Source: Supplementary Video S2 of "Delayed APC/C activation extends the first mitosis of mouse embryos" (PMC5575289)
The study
The authors inject mouse zygotes or 2-cell embryos with mRNAs encoding fluorescently tagged cell-cycle proteins and film them live, to ask how the timing of the first embryonic M-phase is regulated.

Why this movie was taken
It is part of the basic description of cyclin behaviour in an embryo given no inhibitor. One representative zygote (F1 C57Bl6 x CBA cross) was injected with mRNAs for histone H2B-RFP, which marks chromatin, and cyclin B1-YFP, whose brightness and position report the amount and location of the tagged cyclin B1. Left panel: H2B-RFP; right panel: cyclin B1-YFP, same embryo. Both are single-plane images in greyscale, so structures can move out of the plane. The clock at top right gives hours:minutes relative to nuclear envelope breakdown (0:00), running from -1:15 to 7:00 in 34 frames, about 15 min apart. Recording covers the 1- to 2-cell transition. No scale bar is visible in the frames supplied.

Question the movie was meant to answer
Where is cyclin B1 in the embryo, and how do its location and level change, if at all, relative to the state of the chromatin over the first division?

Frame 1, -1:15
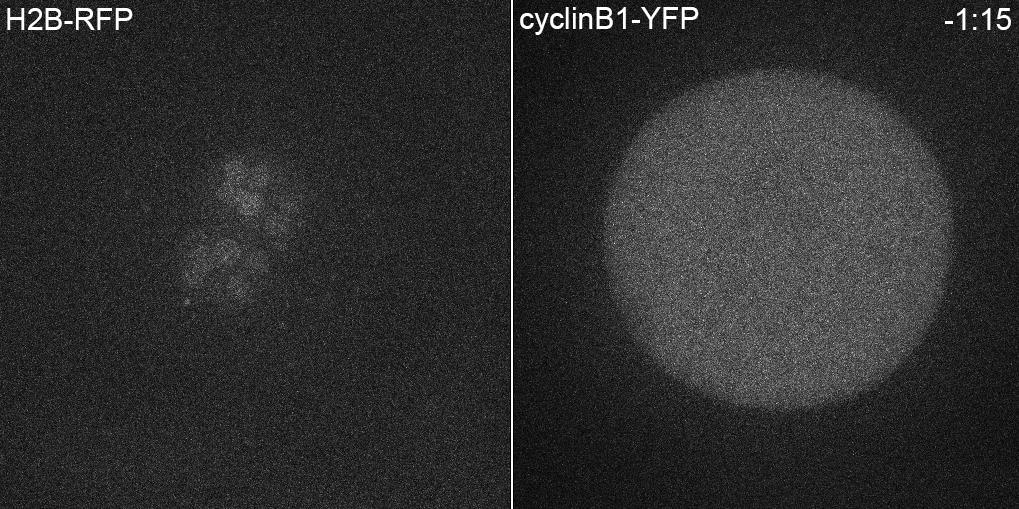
This is a one-cell mouse embryo approaching its first mitosis, with the maternal and paternal genomes still in separate pronuclei. Entry into M-phase depends on CDK1, which needs cyclin B1 as its activating partner. Cyclin B1 is made continuously through interphase; in other cells the complex is held mainly in the cytoplasm by nuclear export until it moves into the nucleus around mitotic entry. Once chromosomes are attached to the spindle, APC/C tags cyclin B1 for proteasomal destruction, CDK1 activity falls and the cell exits mitosis. The movie asks where and when these steps occur in the zygote. Because the tagged cyclin comes from injected mRNA, its brightness reports the balance of that synthesis against destruction, not the endogenous level.

At 75 minutes before envelope breakdown, the embryo is probably in G2. H2B-RFP marks two neighbouring, patchy chromatin territories near the middle of the cell, consistent with two apposed pronuclei whose chromatin is still largely uncondensed. Nucleolar precursor bodies could be the darker gaps or, if they hold surplus tagged histone, the rounded bright patches; H2B alone cannot say which. Cyclin B1-YFP has already accumulated throughout the cell and is only slightly dimmer over the pronuclei, by about 5% in one and 2% in the other. Out-of-focus cytoplasm above and below would mask part of any difference, so net nuclear exclusion is probable but its true strength is unknown.

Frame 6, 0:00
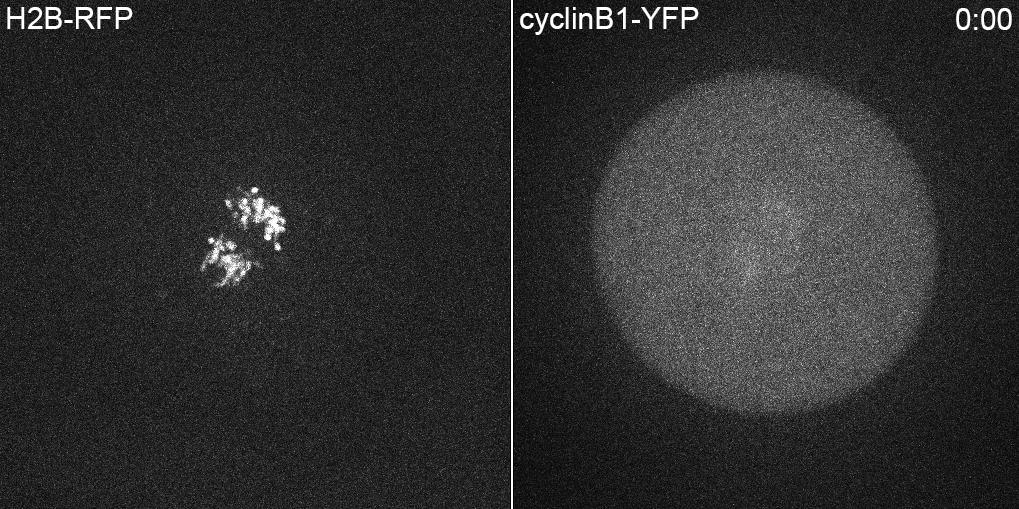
The zygote has entered mitosis, and cyclin B1 moved into both pronuclei just before their envelopes broke down. The cell-wide cyclin B1-YFP signal rose by about a tenth up to -0:15, as expected while synthesis still exceeds destruction. The weak exclusion from the pronuclei lasted until -0:45 and had all but gone by -0:30; by -0:15 cyclin filled both pronuclei to about one and a half times the cytoplasmic level. Most of the switch from net export to net import therefore took about 15 minutes. In human cells, cyclin B1-CDK1 is first activated about 20 minutes before envelope breakdown and at once begins to enter the nucleus (PMC5748970); a similar switch is probable here. Chromatin condensed alongside: H2B-RFP resolved into threads by -0:15 and compact chromosomes at 0:00, as expected if nuclear CDK1 is driving condensation.

At breakdown the nuclear pool has largely dispersed, leaving cyclin about 20% brighter around the chromosomes than elsewhere, either undispersed nucleoplasm or cyclin on early spindle structures. The cytoplasm has not dimmed, so mixing explains this better than APC/C-driven destruction. The chromosomes have drawn inward but remain in two groups, presumably the maternal and paternal sets, not yet united on a common plate.

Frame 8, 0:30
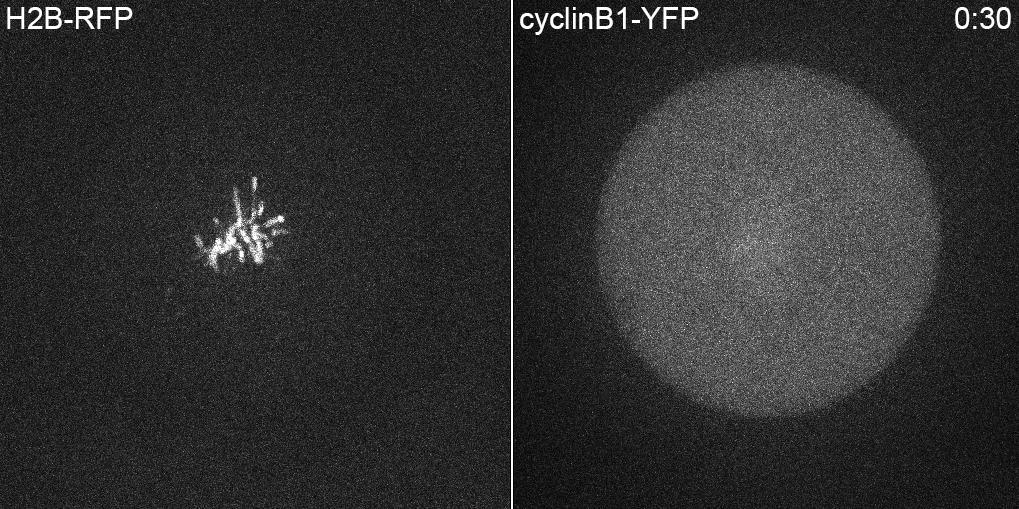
The zygote is in prometaphase, gathering the two parental chromosome sets into one group while cyclin B1 stays high. H2B-RFP shows the sets meeting by 0:15. By 0:30 they form one irregular cluster with a rough band beginning to emerge, but several chromosomes or arms still project from it, so no tidy metaphase plate is visible in this plane. Microtubules are probably doing the gathering. Other work on mouse zygotes finds that each parental genome first builds its own spindle, without centrioles, and that the two then align; a shared cluster therefore need not mean the genomes have mixed.

Cyclin B1-YFP shows no clear overall loss, so net destruction has not begun, plausibly because unattached kinetochores keep the spindle checkpoint restraining APC/C. Its faint enrichment persists and now sits around the single cluster. After 30 minutes, leftover nucleoplasm is an unlikely explanation; spindle binding fits better, although organelle exclusion from the spindle region could also raise the signal there.

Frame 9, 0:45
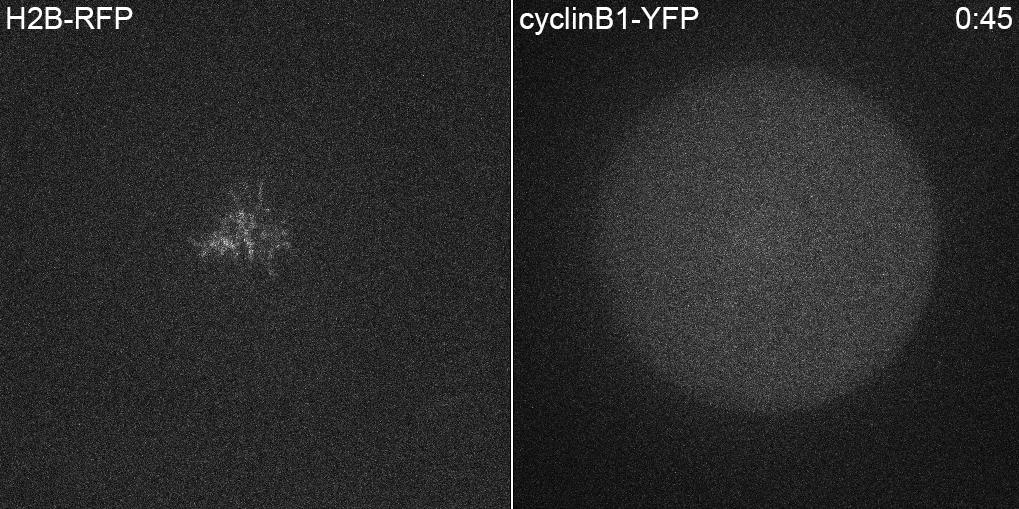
The zygote is lining up its chromosomes and has probably begun destroying cyclin B1. The dense core of the H2B-RFP cluster has narrowed since 0:30 into a rough band about twice as wide as it is thick, with long arms still projecting on both sides and no separating sets. This may be an early metaphase plate: mouse telocentric chromosomes can hold their centromeres in line while their arms hang free, though no kinetochore marker shows it.

Cyclin B1-YFP falls by about 40% across the whole cell. H2B-RFP dims even more over the same 15 minutes, although APC/C does not target it, and the chromosomes are less sharp, so an imaging change contributes and the exact cyclin loss is uncertain here. Blur should spread light from thin chromosomes far more than it dims a protein filling the whole cell, however, and the extra glow around the cell does not make up the missing cyclin signal. APC/C activation is the likeliest cause. Other work finds that zygotes, unlike two-cell embryos, delay destruction of APC/C targets until the spindle and plate are built (PMC10965688), which fits the timing. The remaining cyclin is still about 15% brighter around the chromosomes, so the enrichment is fading with the pool more than disappearing.

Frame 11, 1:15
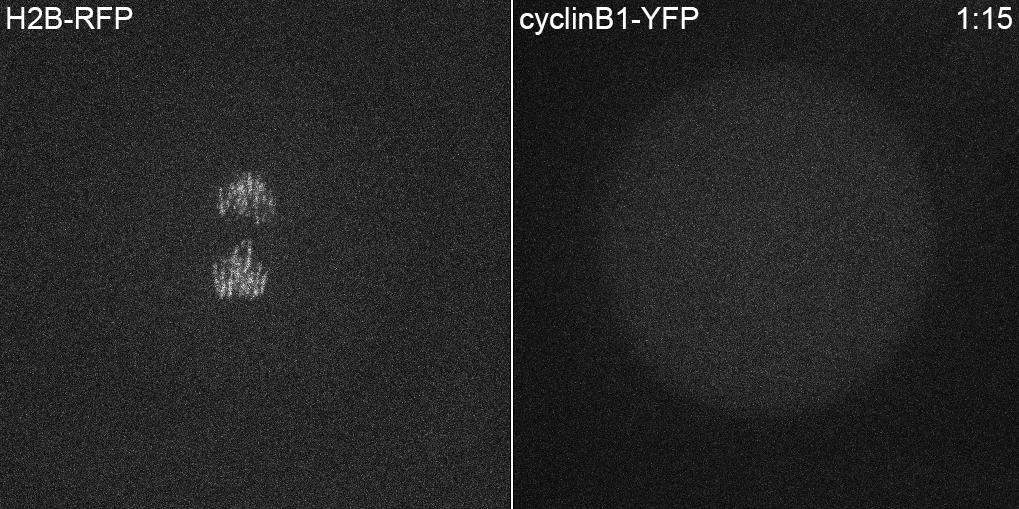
The zygote has entered anaphase while destroying much of its cyclin B1. At 1:00 its chromosomes still formed one rough band with projecting arms; by 1:15 two sets have separated at right angles to that band, with their arms trailing toward the gap. The band was therefore probably the metaphase plate, untidy because of its long free arms. The trailing arms fit mouse telocentric chromosomes being pulled by kinetochores near one end. The cell is still nearly round, without a clear furrow.

Cyclin B1-YFP at 1:00 was still about 40% below its level at 0:30 even though H2B-RFP had recovered most of its brightness and sharpness, so a substantial part of the pool was lost before visible separation. By 1:15 it falls again by about half, to roughly 30% of the 0:30 level, although H2B-RFP is no weaker than at 0:45, so focus alone cannot explain it. APC/C-Cdc20, released by checkpoint satisfaction, probably drives both events: cyclin loss lowers CDK1 activity, and securin loss frees separase to cut cohesin. The chromosome-region enrichment was still detectable at 1:00; at 1:15 a faint cell-wide signal remains, either residual cyclin or autofluorescence, with no clear enrichment at either chromosome set.

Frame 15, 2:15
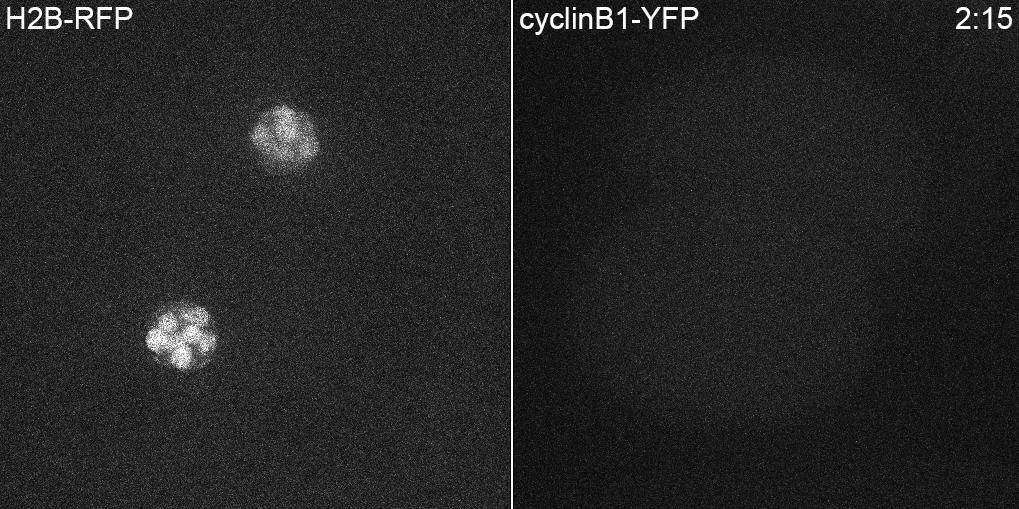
The zygote has left mitosis and cleaved into two blastomeres, each with one interphase nucleus. At 1:30 the chromatids have compacted into two distant masses and a shallow furrow indents the cell between them. By 1:45 the cell is two-lobed and the chromatin fills round nuclei, which swell through 2:15. Falling CDK1 activity probably permits furrowing, envelope reassembly and decondensation, with nuclear import driving growth; the H2B-RFP in the nuclei about doubles between 1:30 and 2:15, as import of new tagged histone would produce. Abscission cannot be resolved.

Cyclin B1-YFP keeps fading, quickly at first and then slowly, reaching at 2:15 little more than half its level at 1:15, so much of the signal in early anaphase was still cyclin being destroyed. Any translation from the injected mRNA is still outpaced by destruction, plausibly through APC/C-Cdh1 in G1. What remains may be largely autofluorescence and is too weak to judge nuclear exclusion.

H2B-RFP forms rounded bright domains in each nucleus, perhaps condensed chromatin, or surplus histone in nucleolar precursor bodies. In this study's companion embryo carrying cyclin A2-YFP, young two-cell nuclei contain several round bodies that exclude the cyclin, so precursor bodies of similar form are expected. In cultured cells, overexpressed H2B can collect in nucleoli (PMC6165600). The brightness difference between sister nuclei probably reflects focal depth.

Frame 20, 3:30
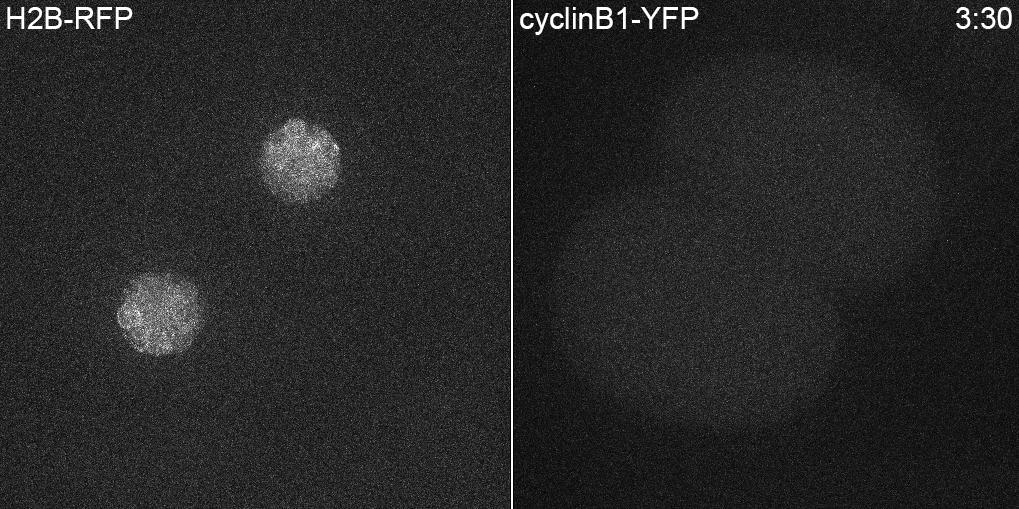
Both blastomeres are progressing through interphase, enlarging their nuclei while cyclin B1 begins to accumulate again. Cyclin B1-YFP stops falling by 2:30 and then rises steadily to 3:30, in both cells, until their outlines stand clear of the background. It gains more than half over its minimum while the H2B-RFP signal per nucleus changes much less, so a general brightening does not explain it. Synthesis now exceeds destruction; in other cells APC/C-Cdh1 activity falls near S-phase entry, but this movie has no replication marker. The level is still under a third of that before mitosis, and cyclin shows no clear nuclear enrichment or exclusion.

Nuclear H2B-RFP grows paler because each nucleus gains about 70 to 85% in area, diluting its histone, not because histone is lost. The rounded domains lose contrast from about 2:30, and by 3:15 the histone is nearly even. At 3:30 faint rings appear where a filled domain had been, one at the edge of each nucleus. That conversion fits nucleolar precursor bodies releasing surplus histone and leaving a rim of chromatin, although decondensing chromatin could also contribute. Small bright spots persist at one nucleus's edge, perhaps heterochromatin.

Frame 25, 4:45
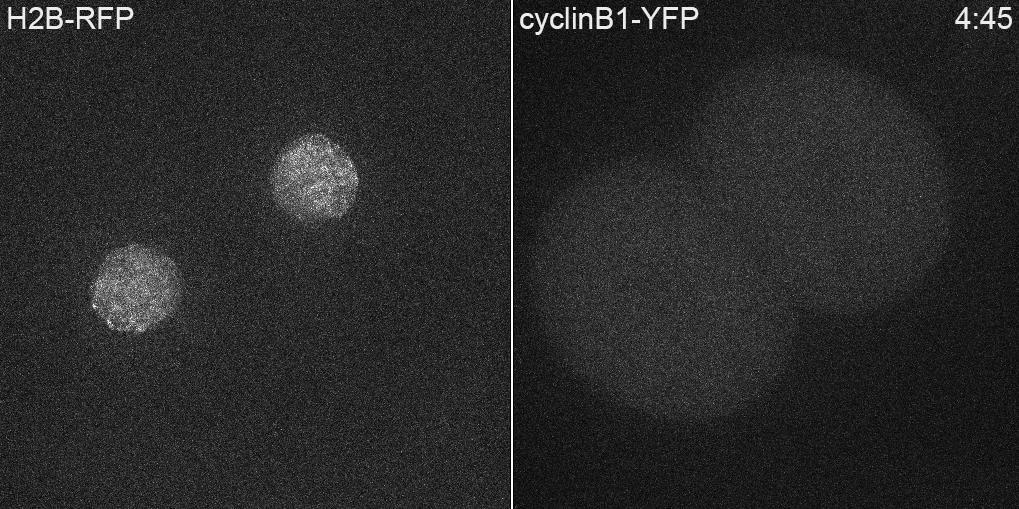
Both blastomeres remain in interphase, steadily rebuilding their cyclin B1 pools. Cyclin B1-YFP rises by nearly half between 3:30 and 4:45 at an almost constant rate, similarly in both cells, and reaches about 40% of its brightness before mitosis. H2B-RFP shows no comparable gain, so general brightening is an unlikely cause. Synthesis from the injected mRNA is outpacing destruction. The similar rise in both cells suggests that they inherited comparable mRNA and share a cell-cycle state. In other studies, mouse two-cell embryos have a short G1 and a long G2, so these cells are probably in S phase, far from mitosis. Consistent with this, cyclin shows no nuclear enrichment and the chromatin does not condense. From about 4:00 cyclin is instead often slightly dimmer over the nuclei, by a few per cent, which suggests that net export keeps it cytoplasmic.

The nuclei grow slightly, by about 15% in area, probably through continued import, while H2B-RFP stays finely granular. Faint rings recur near the edges of the nuclei, including one that keeps its place at the edge of one nucleus through these frames, which supports chromatin-rimmed precursor bodies even though each ring is near the noise. The small bright foci are probably heterochromatin moving through the focal plane.

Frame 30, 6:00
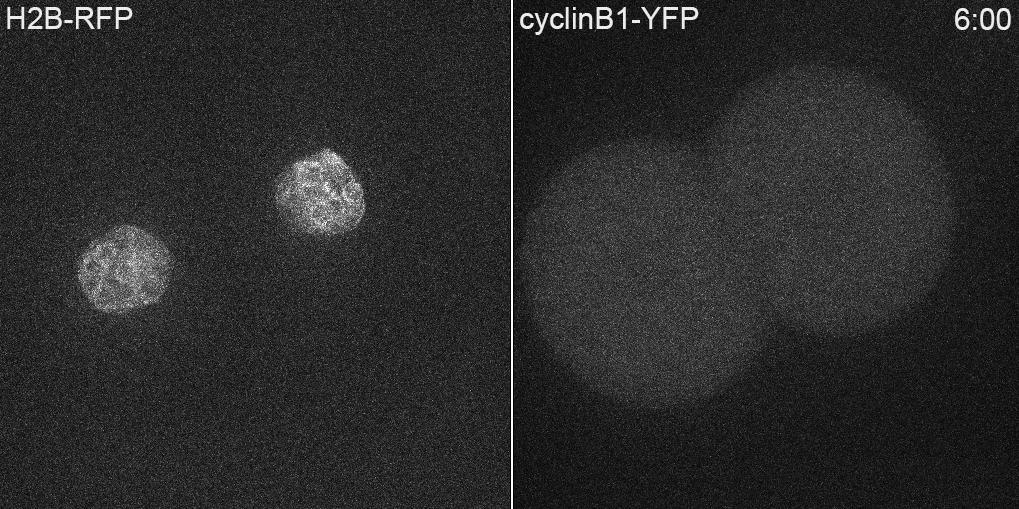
Both blastomeres remain in interphase, still adding cyclin B1 while chromatin reorganises inside nuclei that have almost stopped enlarging. Cyclin B1-YFP gains about another quarter between 4:45 and 6:00, similarly in both cells, to roughly half its brightness before mitosis. It is higher at 5:45 than at 4:45 although H2B-RFP is no brighter, so focus cannot explain the rise. Cyclin is about 5% dimmer over one nucleus and about 1% dimmer over the other, where a difference is not certain. This weak exclusion probably reflects net nuclear export diluted by out-of-focus cytoplasm. Accumulation alone has therefore not triggered nuclear entry. In the companion embryo, tagged cyclin A2 is concentrated in the nucleus by this stage, so the two cyclins are sorted differently.

H2B-RFP grows coarser from 5:00, waxing and waning with focus, and by 6:00 resolves into strands, gaps and small rings, most clearly in one nucleus. This strengthens the case for chromatin packed around nucleolar precursor bodies, as known from other mouse embryos. Early condensation is unlikely without separate threads or nuclear cyclin. Replication could also be remodelling chromatin, but no marker tests this.

One nuclear outline becomes more angular, possibly through chromatin or cytoskeletal forces on the envelope. The blastomeres also become rounder, perhaps through cortical tension recovering after cleavage.

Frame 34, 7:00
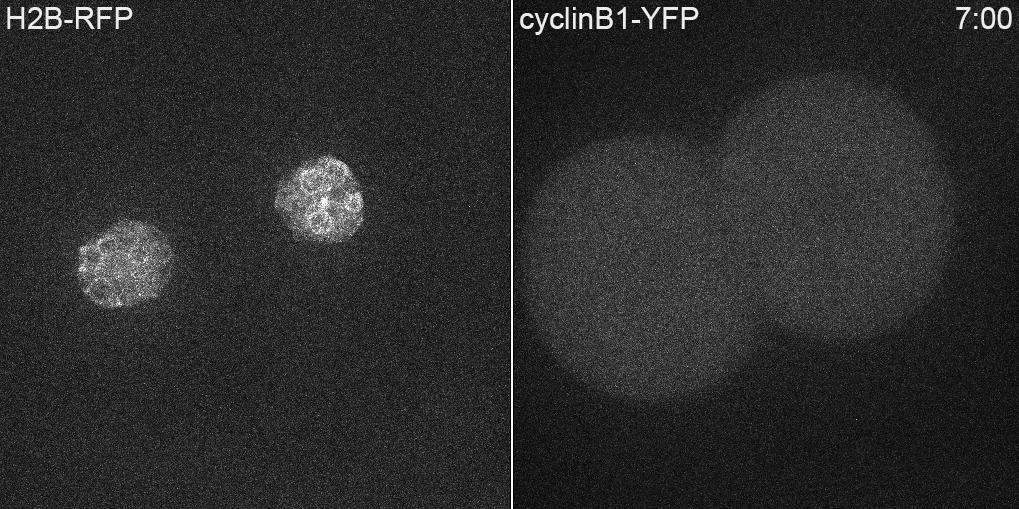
Both blastomeres remain in interphase, with their chromatin now clearly organised around several nucleolar precursor bodies. H2B-RFP rings with darker centres sharpen in both nuclei from 6:15, and several keep roughly the same relative positions in successive frames, which strengthens the earlier reading and argues against transient noise. One nucleus loses definition after 6:30, probably through focus. A bright spot persists between rings in the other, possibly clustered pericentromeric heterochromatin; other work describes it forming rims around these bodies early in the two-cell stage and rounder patches beside them later (PMC3517311), but H2B cannot identify it.

The nuclei do not enlarge, and no chromosome threads form. Cyclin B1-YFP gains up to about a tenth by 6:30 and then levels off, at nearly 60% of its brightness before mitosis. It shows no nuclear enrichment and stays slightly dimmer over one nucleus, so mitotic entry is not approaching visibly even though the pool is now substantial. Synthesis and destruction may be coming closer to balance, but the plateau is too short to be sure.

Overall, the embryo's tagged cyclin B1 entered the pronuclei just before envelope breakdown, stayed abundant through early mitosis, fell by about 40% as the chromosomes lined up and further through anaphase and cleavage, and then rebuilt steadily in both daughter cells without entering their nuclei in bulk.

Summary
Cyclin B1 activates CDK1 to drive M-phase, and APC/C-directed destruction of cyclin B1 normally lets the cell leave it. In this zygote, tagged cyclin B1 was abundant and nearly even across the cell from -1:15 to -0:30, with weak pronuclear exclusion that faded, then filled both pronuclei by -0:15 as chromatin resolved into threads. After envelope breakdown at 0:00, it dispersed but stayed high, about 20% brighter around chromosomes that met by 0:15. From 0:45 the chromosomes formed a rough band and cyclin was about 40% lower; by 1:15 it had halved again and the chromosome sets had separated. A furrow appeared at 1:30, and two lobes with round nuclei by 1:45. Cyclin faded on to a minimum at 2:15 to 2:30. Low CDK1 activity probably permitted cleavage and nuclear reassembly. Cyclin then rebuilt steadily in both blastomeres, reaching nearly 60% of its premitotic brightness at 7:00 without nuclear enrichment. Their nuclei enlarged and H2B-RFP evened out, then formed rings, without signs of mitotic entry.

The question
The movie answers this largely: clearly for the sequence, less so for exact timing and cause. Cyclin B1 is cell-wide before mitosis (-1:15), concentrates in the pronuclei as chromatin condenses (-0:15), and is cell-wide with modest chromosome-region enrichment in prometaphase (0:00 to 0:30). Its level is high until 0:30, clearly reduced before the chromosomes separate (1:00), much lower in anaphase (1:15), lowest at 2:15 to 2:30, and rising afterwards. Onset of loss lies between 0:30 and 1:00, probably by 0:45; H2B-RFP also dimmed at 0:45, and sampling was every 15 minutes. One plane in one embryo, reporting tagged protein from injected mRNA, cannot give endogenous levels or show what controls destruction.

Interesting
Cyclin B1-YFP stays about 20% brighter around the chromosomes at 0:30, long after pronuclear contents should have mixed, and still about 13% at 1:00. It may bind the spindle, concentrating CDK1 there, but organelle exclusion could look similar. Confidence is moderate; co-imaging microtubules with a YFP-only control, then depolymerising them, would test this.

Much cyclin was lost while the chromosomes were still one band with projecting arms: the loss at 0:45 persisted at 1:00, when H2B-RFP had recovered. The band lies across the axis of later separation, so this was probably destruction during metaphase, as reported for zygotes (PMC10965688), rather than before alignment. Confidence is good for loss before separation and low for alignment; fast three-dimensional imaging with kinetochore and Mad2 markers, with or without an Mps1 or proteasome inhibitor, would settle it.

H2B-RFP fills rounded domains in new nuclei at 2:15 and evens out by 3:15; faint rings appear at sites of some former domains from 3:30 and are clear by 6:00 to 7:00. Nucleolar precursor bodies may briefly hold surplus histone before keeping only a chromatin rim. The pattern change is clear, its cause uncertain; DNA dye, a nucleolar precursor body marker and varied H2B doses would distinguish stored histone from condensed chromatin.

